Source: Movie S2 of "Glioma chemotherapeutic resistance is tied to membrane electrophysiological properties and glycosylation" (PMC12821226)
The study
The authors use dielectrophoresis (DEP), in which non-uniform alternating electric fields move cells according to their intrinsic electrical properties and size, to measure and sort human glioma cells without labels, and test the sorted cells for resistance to the drug temozolomide.

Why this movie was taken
It shows HOG-A cells (a human glioma line, reclassified as malignant astrocytoma, grown in serum-free medium) passing through the HOAPES-3 microfluidic sorter. Cells are unlabelled, in low-conductivity DEP buffer with 5 µM ROCK inhibitor. The electrodes form a chevron array across the channel; the device has five outlets giving three fractions (outlet 1 in the centre, then 2 and 3 further out). Electrodes are driven at 5 V peak to peak; flow is 8 µL/min. Red text gives the applied frequency, stepped from 1000 to 800, 600, 400, 200, 100 and 0 kHz (field off, "DEP OFF"). Single view; frame interval and scale are not stated.

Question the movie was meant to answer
Does the path of the cells through the electrode array, and the outlet they leave by, depend on the applied frequency, and if so how?

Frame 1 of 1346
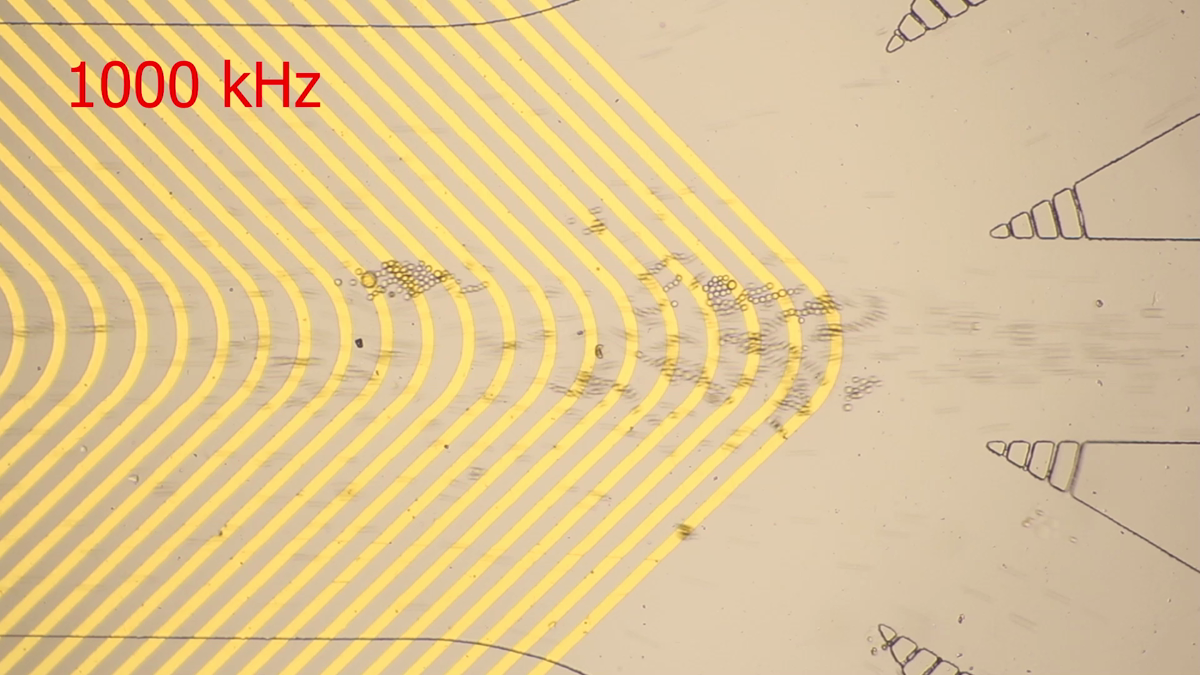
Human glioma cells, rounded up in suspension, are being carried toward the outlets over a chevron of electrodes. Each is a conductive cytoplasm wrapped in a thin insulating plasma membrane. At low frequency the membrane screens the interior; at higher frequency current couples across it capacitively, so in this low-conductivity buffer the cell polarizes more than its surroundings and is drawn to the strong field at electrode edges (positive DEP). The frequency at which this becomes effective depends on cell size and membrane capacitance, which in other cells reflects membrane folding and surface glycans. ROCK inhibitor probably limits the actomyosin blebbing that would disturb that surface.

An earlier version of this device uses a ridged channel upstream to send cells into two streams along the side walls, so that only cells under positive DEP reach the centre (PMC6853802). If this version does the same, the crowd now near the midline at 1000 kHz has been brought in by the electrodes, held against the slanted edges while drag slides it inward. Blurred streaks of fast cells continue toward central outlet 1. Cells line up in short chains and packed rafts, as polarized neighbours do when their induced dipoles attract, although adhesion could also hold the rafts together. Sharply imaged clusters are slow or stalled. A few faint streaks away from the midline are cells escaping focusing or still on their way in.

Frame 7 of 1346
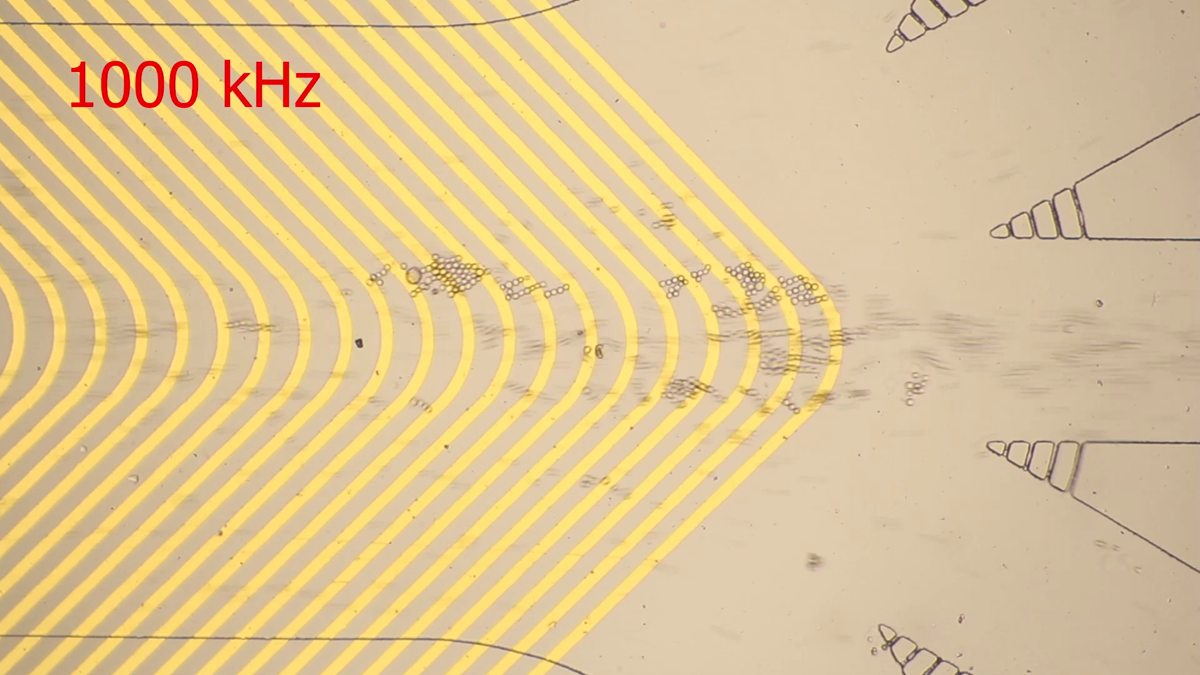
The glioma rafts are travelling rather than trapped: drag exceeds the electrode hold and carries them downstream across successive electrodes. The large upstream raft advances by about one electrode spacing and those near the tips go further, with little inward movement, so at this position most of their focusing has probably already happened. This corrects my earlier "slow or stalled"; they creep. They still lag behind the streaked cells, probably because positive DEP has drawn them down toward the electrodes, where flow is slowest.

A small cluster just past the last electrode stays together and slow as it drifts toward outlet 1. Adhesion could explain this once the field is weak, as could having left the array close to the floor, where shear has had little time to separate it.

Meanwhile, an off-axis, blurred clump leaves the array and drifts outward in line with outlet 2. It may ride higher, in weaker field, or contain cells with poorer polarization, perhaps damaged ones.

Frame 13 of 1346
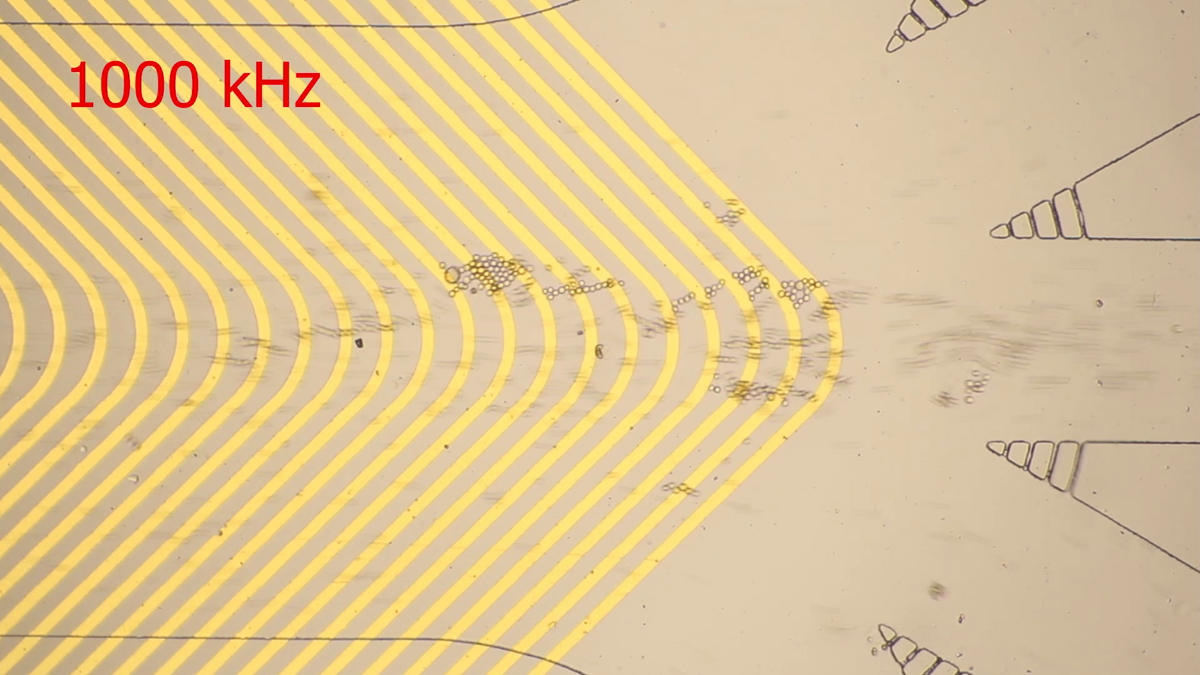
The glioma cells remain attracted at 1000 kHz, but capture is a contest with drag and its outcome depends on the cell. The large raft creeps one more electrode spacing downstream, still with almost no inward shift. Just ahead of it, short parallel rows reorganize into a single longer chain spanning neighbouring electrodes. That rearrangement favours mutual dipole attraction over fixed adhesion, because dipoles tend to line up along the field between electrodes.

Two small off-axis groups also cross electrodes without sliding inward. One slows, sharpens and now shows as a short chain, so it is polarized yet not guided. Poor polarization therefore need not explain every escape; late capture, too few electrodes from the end, is a likely alternative. A blurred clump farther upstream moves much faster, probably higher in the flow.

Past the array, the small cluster remains together heading for outlet 1, while the earlier off-axis clump passes the divider tip on its outlet 2 side.

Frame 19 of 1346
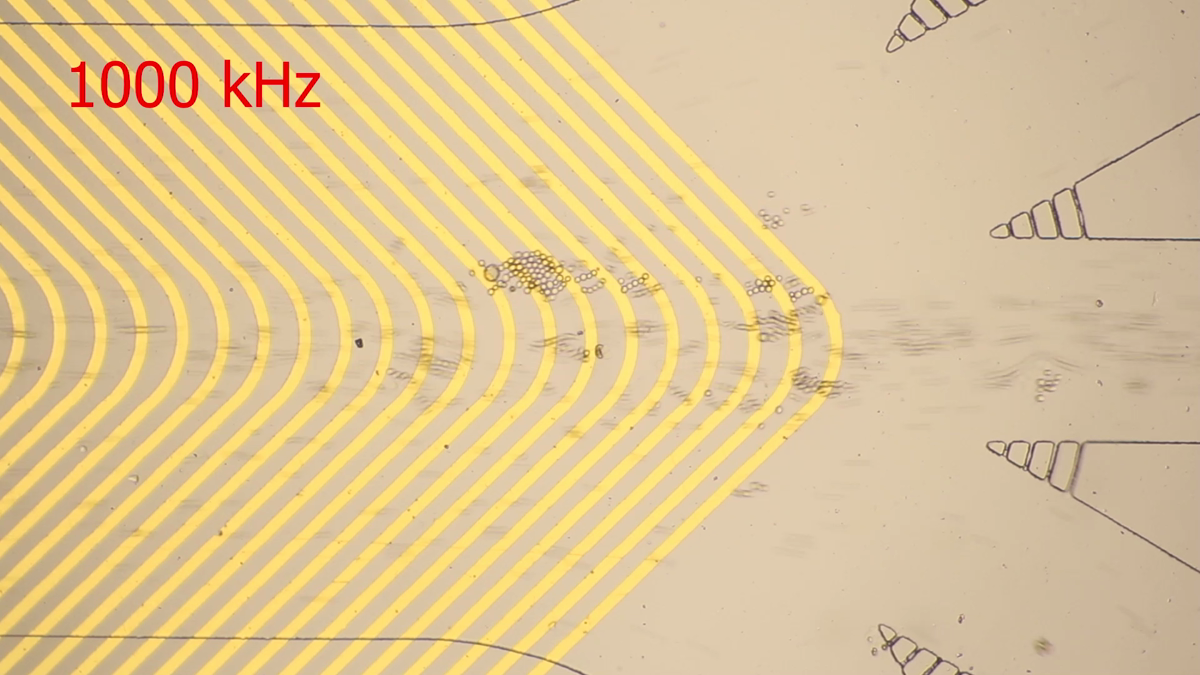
The field at 1000 kHz holds glioma cells together as well as guiding them, and several groups now loosen or speed up at the array's edge. One off-axis group crosses the last electrode and several of its cells separate, though a core still touches. The other off-axis group turns to a streak, probably as drag takes over from the fading attraction. Both leave far from the midline, so late capture remains plausible.

Within the array, the long chain ahead of the large raft breaks into two compact groups, then re-forms as short parallel rows. Repeated rearrangement argues further for induced-dipole attraction that changes as cells cross electrodes and gaps; firm adhesion should resist it. The small cluster nearing outlet 1 stays intact, however, so some adhesion is still possible.

The raft creeps on by about one spacing, while the blurred upstream clump travels roughly five times as far with almost no inward shift, consistent with a higher path where attraction is weak. The earlier escaping clump continues into outlet 2.

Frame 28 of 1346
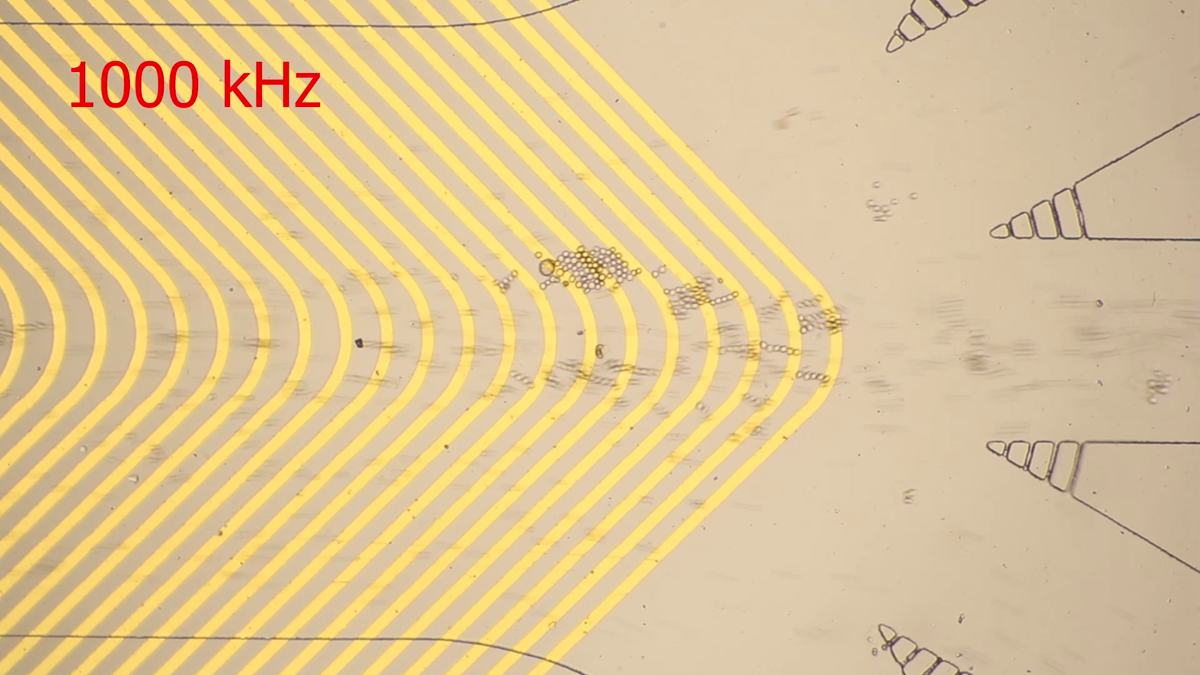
Induced dipoles continue to organize the glioma cells at 1000 kHz, and the chains' orientation now makes that case stronger. Short chains tilt in opposite directions on the two arms of the chevron, roughly perpendicular to the local electrodes, and run nearly along the flow close to the midline, where two chains bridge the last gaps. They follow the expected field direction between electrodes, which neither adhesion nor drag alone readily explains. The parallel rows ahead of the large raft pack into a second, compact raft, while the large raft itself creeps about one and a third spacings with almost no inward shift.

Beyond the array, the small cluster enters outlet 1 still intact, so adhesion remains possible there. The three off-axis groups show the cost of missed guidance: the loosened group spreads further and all three drift on the outlet 2 side of the dividers. The fast, blurred clump moves outward as it exits, probably carried by diverging flow.

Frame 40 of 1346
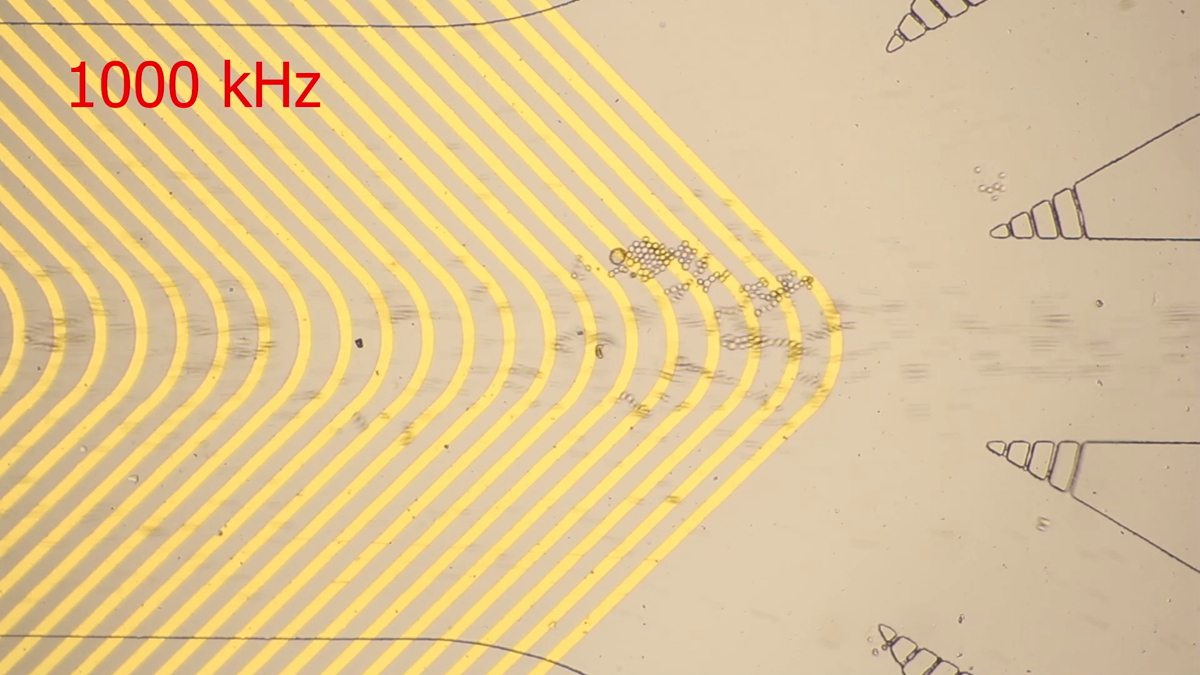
At 1000 kHz the glioma cells keep assembling and breaking up as the balance between induced-dipole attraction and shear shifts across the array. Near the midline, arriving cells join into long, partly double chains along the flow that move roughly twice as fast as the large raft. The raft advances just over one and a half spacings, drifting slightly outward, and its leading edge loosens into small groups and short chains. The raft ahead stretches into a tilted strand, again close to the expected field direction.

Beyond the last electrode, the loosened off-axis group loses its touching core and spreads as it nears the outlet 2 side of the divider, so firm adhesion did not hold those cells together. A tiny group on the opposite side stays together, also bound for outlet 2.

An unusually large round body, probably an enlarged cell though possibly a bubble, stays at the large raft's trailing edge. If it is a cell, its volume should strengthen its attraction to the electrodes.

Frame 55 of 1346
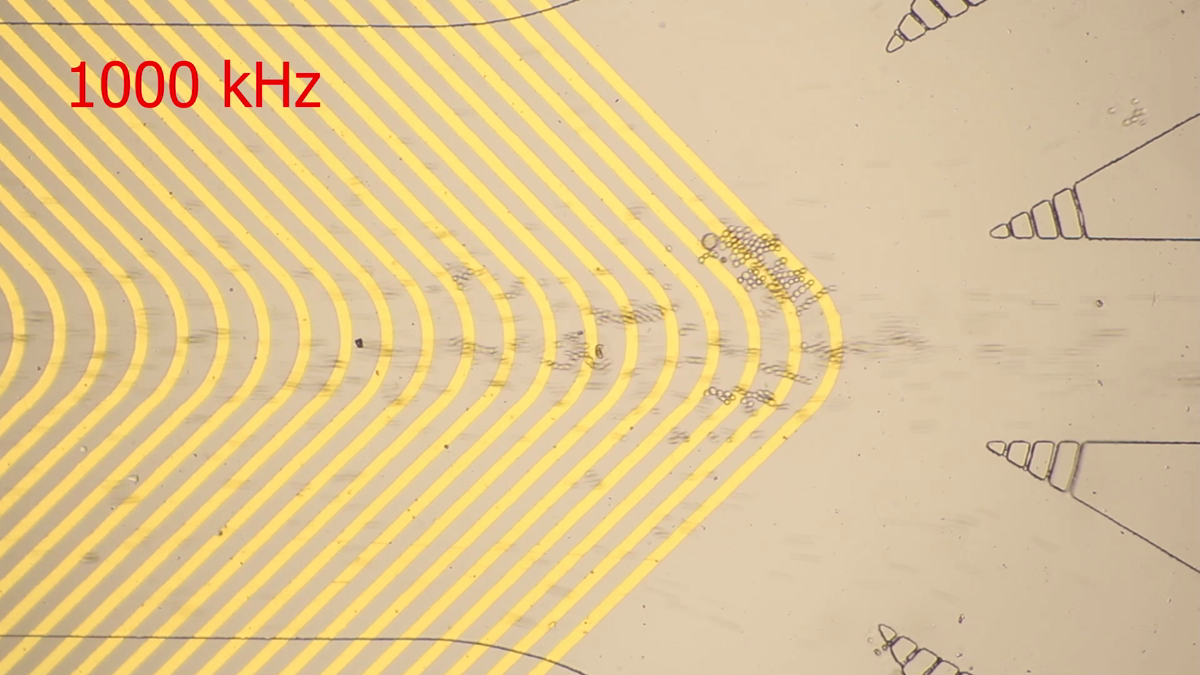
At 1000 kHz the large glioma raft keeps creeping at an even pace, a little over two electrode spacings in this interval, with no clear halt at each electrode. Drag and electrode hold therefore stay nearly balanced as it crosses edge after edge, perhaps because a raft several electrodes long is always gripped at some edge and released at another. Its inner, leading side sheds groups toward the chevron tip while its trailing side drifts slightly outward, so the raft now stretches along the last electrodes. The strand ahead has left and the shed groups have moved into its place. Streaks past the last electrode suggest cells accelerate once the attraction fades, probably also lifting into faster flow.

Near the midline, arriving cells still form short, slanted rows and chains, and most streaks continue toward outlet 1. On the opposite arm, a sharply resolved group now creeps across the last electrodes, probably captured late.

The loosened off-axis group is now inside outlet 2, and the tiny opposite group has also gone that way. The oversized body keeps pace with the raft, giving no separate sign of stronger attraction.

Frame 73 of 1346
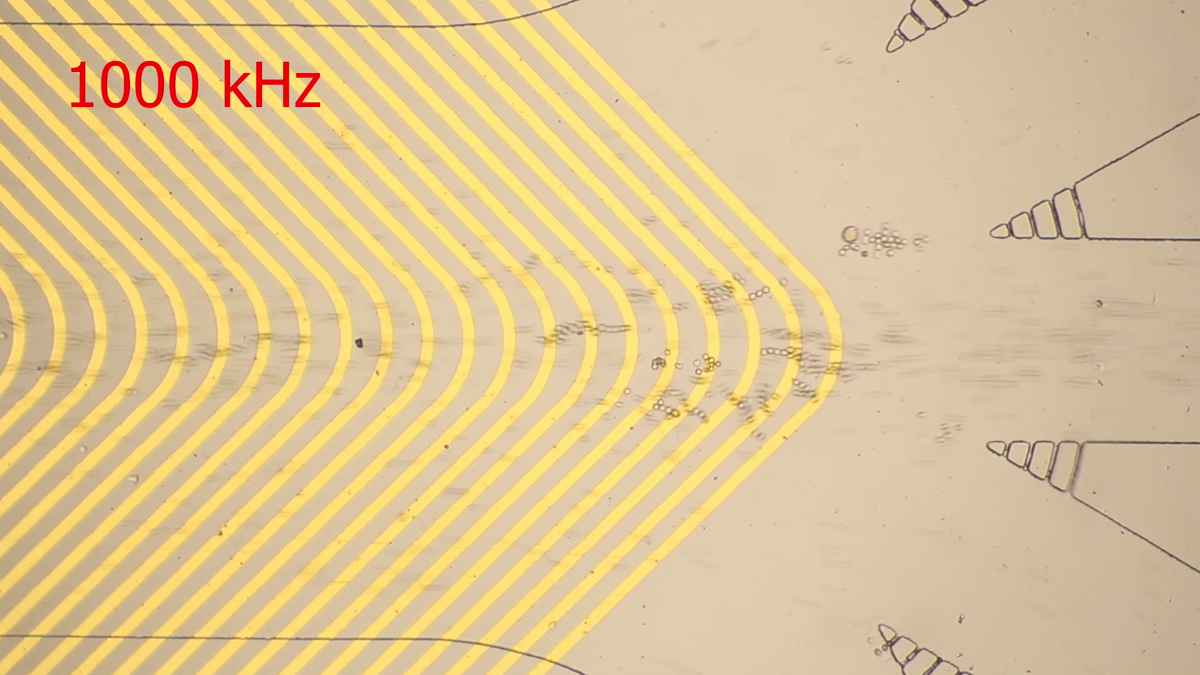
The large glioma raft leaves the array in two ways, which suggests that a cell's final position on the chevron sets its exit path. The inner group, closer to the tip, crosses the last electrode and is soon lost among the fast streaks. The outer group, with the oversized body, leaves farther from the midline and speeds up only about 1.5-fold, then drifts slowly toward the divider between outlets 1 and 2. That weakens my idea that released cells generally lift into faster flow; this group probably stays near the floor. It stretches along the flow and loosens as dipole attraction fades, though some contacts persist.

On the opposite arm, the late-captured group mostly disperses at the edge, leaving a few cells near the other divider.

Around the midline, arriving cells renew the chains. Some gather around a dark irregular body, perhaps a dead cell or debris, that holds, jumps forward, then holds again, as local trapping against drag would produce.

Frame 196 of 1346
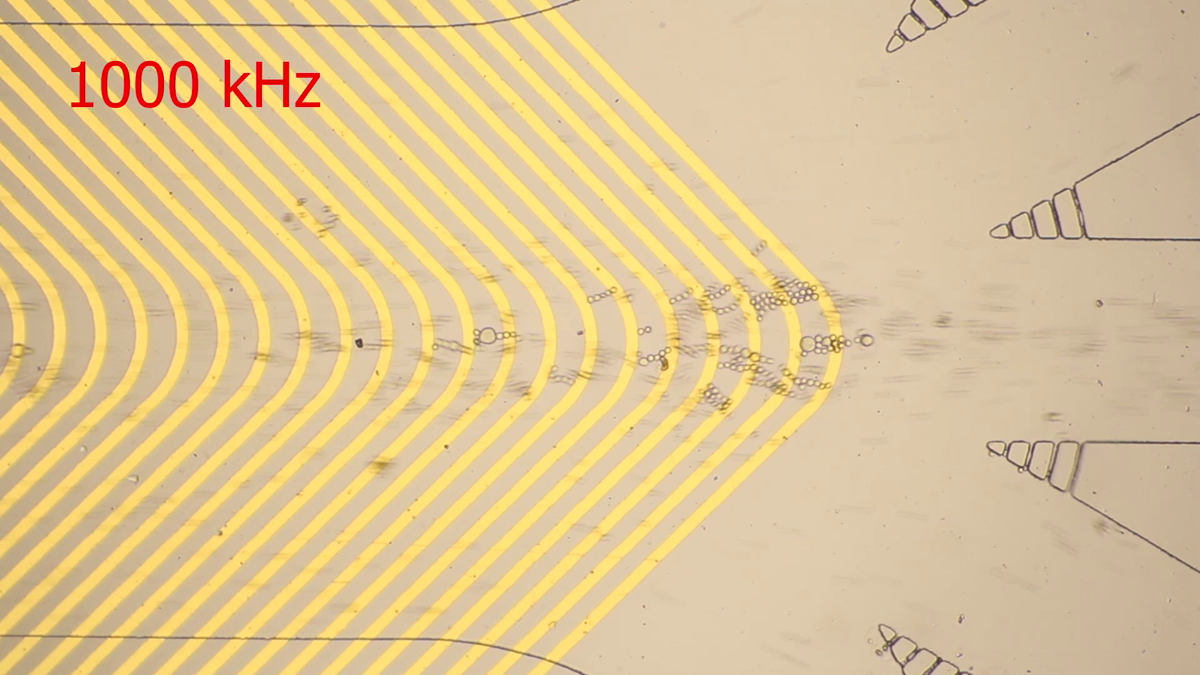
At 1000 kHz the glioma cells reach a turnover state: capture and release continue together, so rafts on both sides of the midline near the tip grow, empty and refill. They are large midway, largely replaced by streaks and short chains soon after, then rebuilt, while most streaks still enter outlet 1. The outer raft group, with its oversized body, also ends in outlet 1, just inside the divider.

Several more oversized bodies now arrive close to the midline. Smaller cells join them head to tail along the flow, which favours similarly polarized enlarged cells over insulating bubbles, though this is not proof. Their central position would fit attraction rising faster with size than drag.

The dark body no longer jumps: it stays fixed as cells pass, probably stuck to the floor, so trapping alone need not hold it. Blurred clumps still escape off-axis with little inward movement, at least one into outlet 2, so focusing remains incomplete.

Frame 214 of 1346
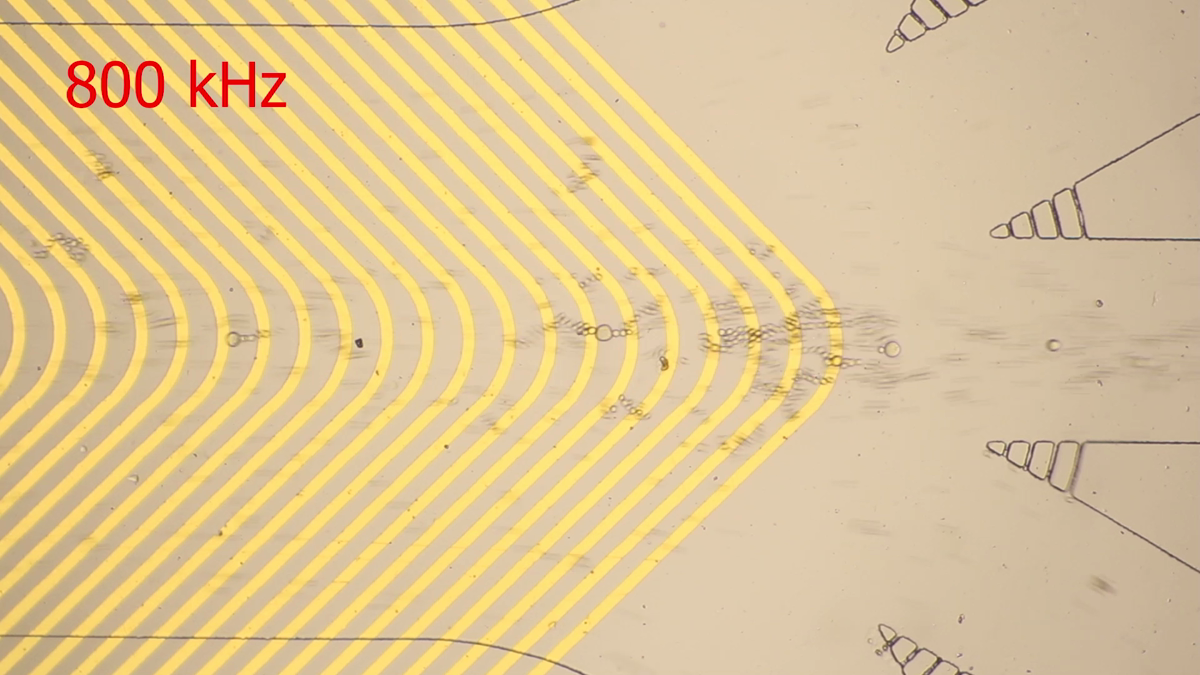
The glioma cells stay polarized and guided as the drive drops to 800 kHz, with no abrupt release. This suggests that current still crosses their membranes well at 800 kHz, safely above the frequency where attraction fails. Chains still follow the flow near the midline, the oversized body within the array creeps at much the same pace before and after the step, and most streaks enter outlet 1. The flanking raft thins into streaks, but it was already shrinking at 1000 kHz. Cells now leaving were guided mostly at the earlier frequency, so the outlets cannot yet report the change.

The leading oversized body crosses the tip and loses its chained neighbours, as expected when dipole attraction fades. It then drifts slowly, while a smaller cell ahead accelerates into outlet 1. The larger body probably stays nearer the floor, through weight or residual attraction.

The blurred clump reaches outlet 2 at constant speed. A slower off-axis group drifts outward both before and after the step, so its failure to focus is not caused by 800 kHz.

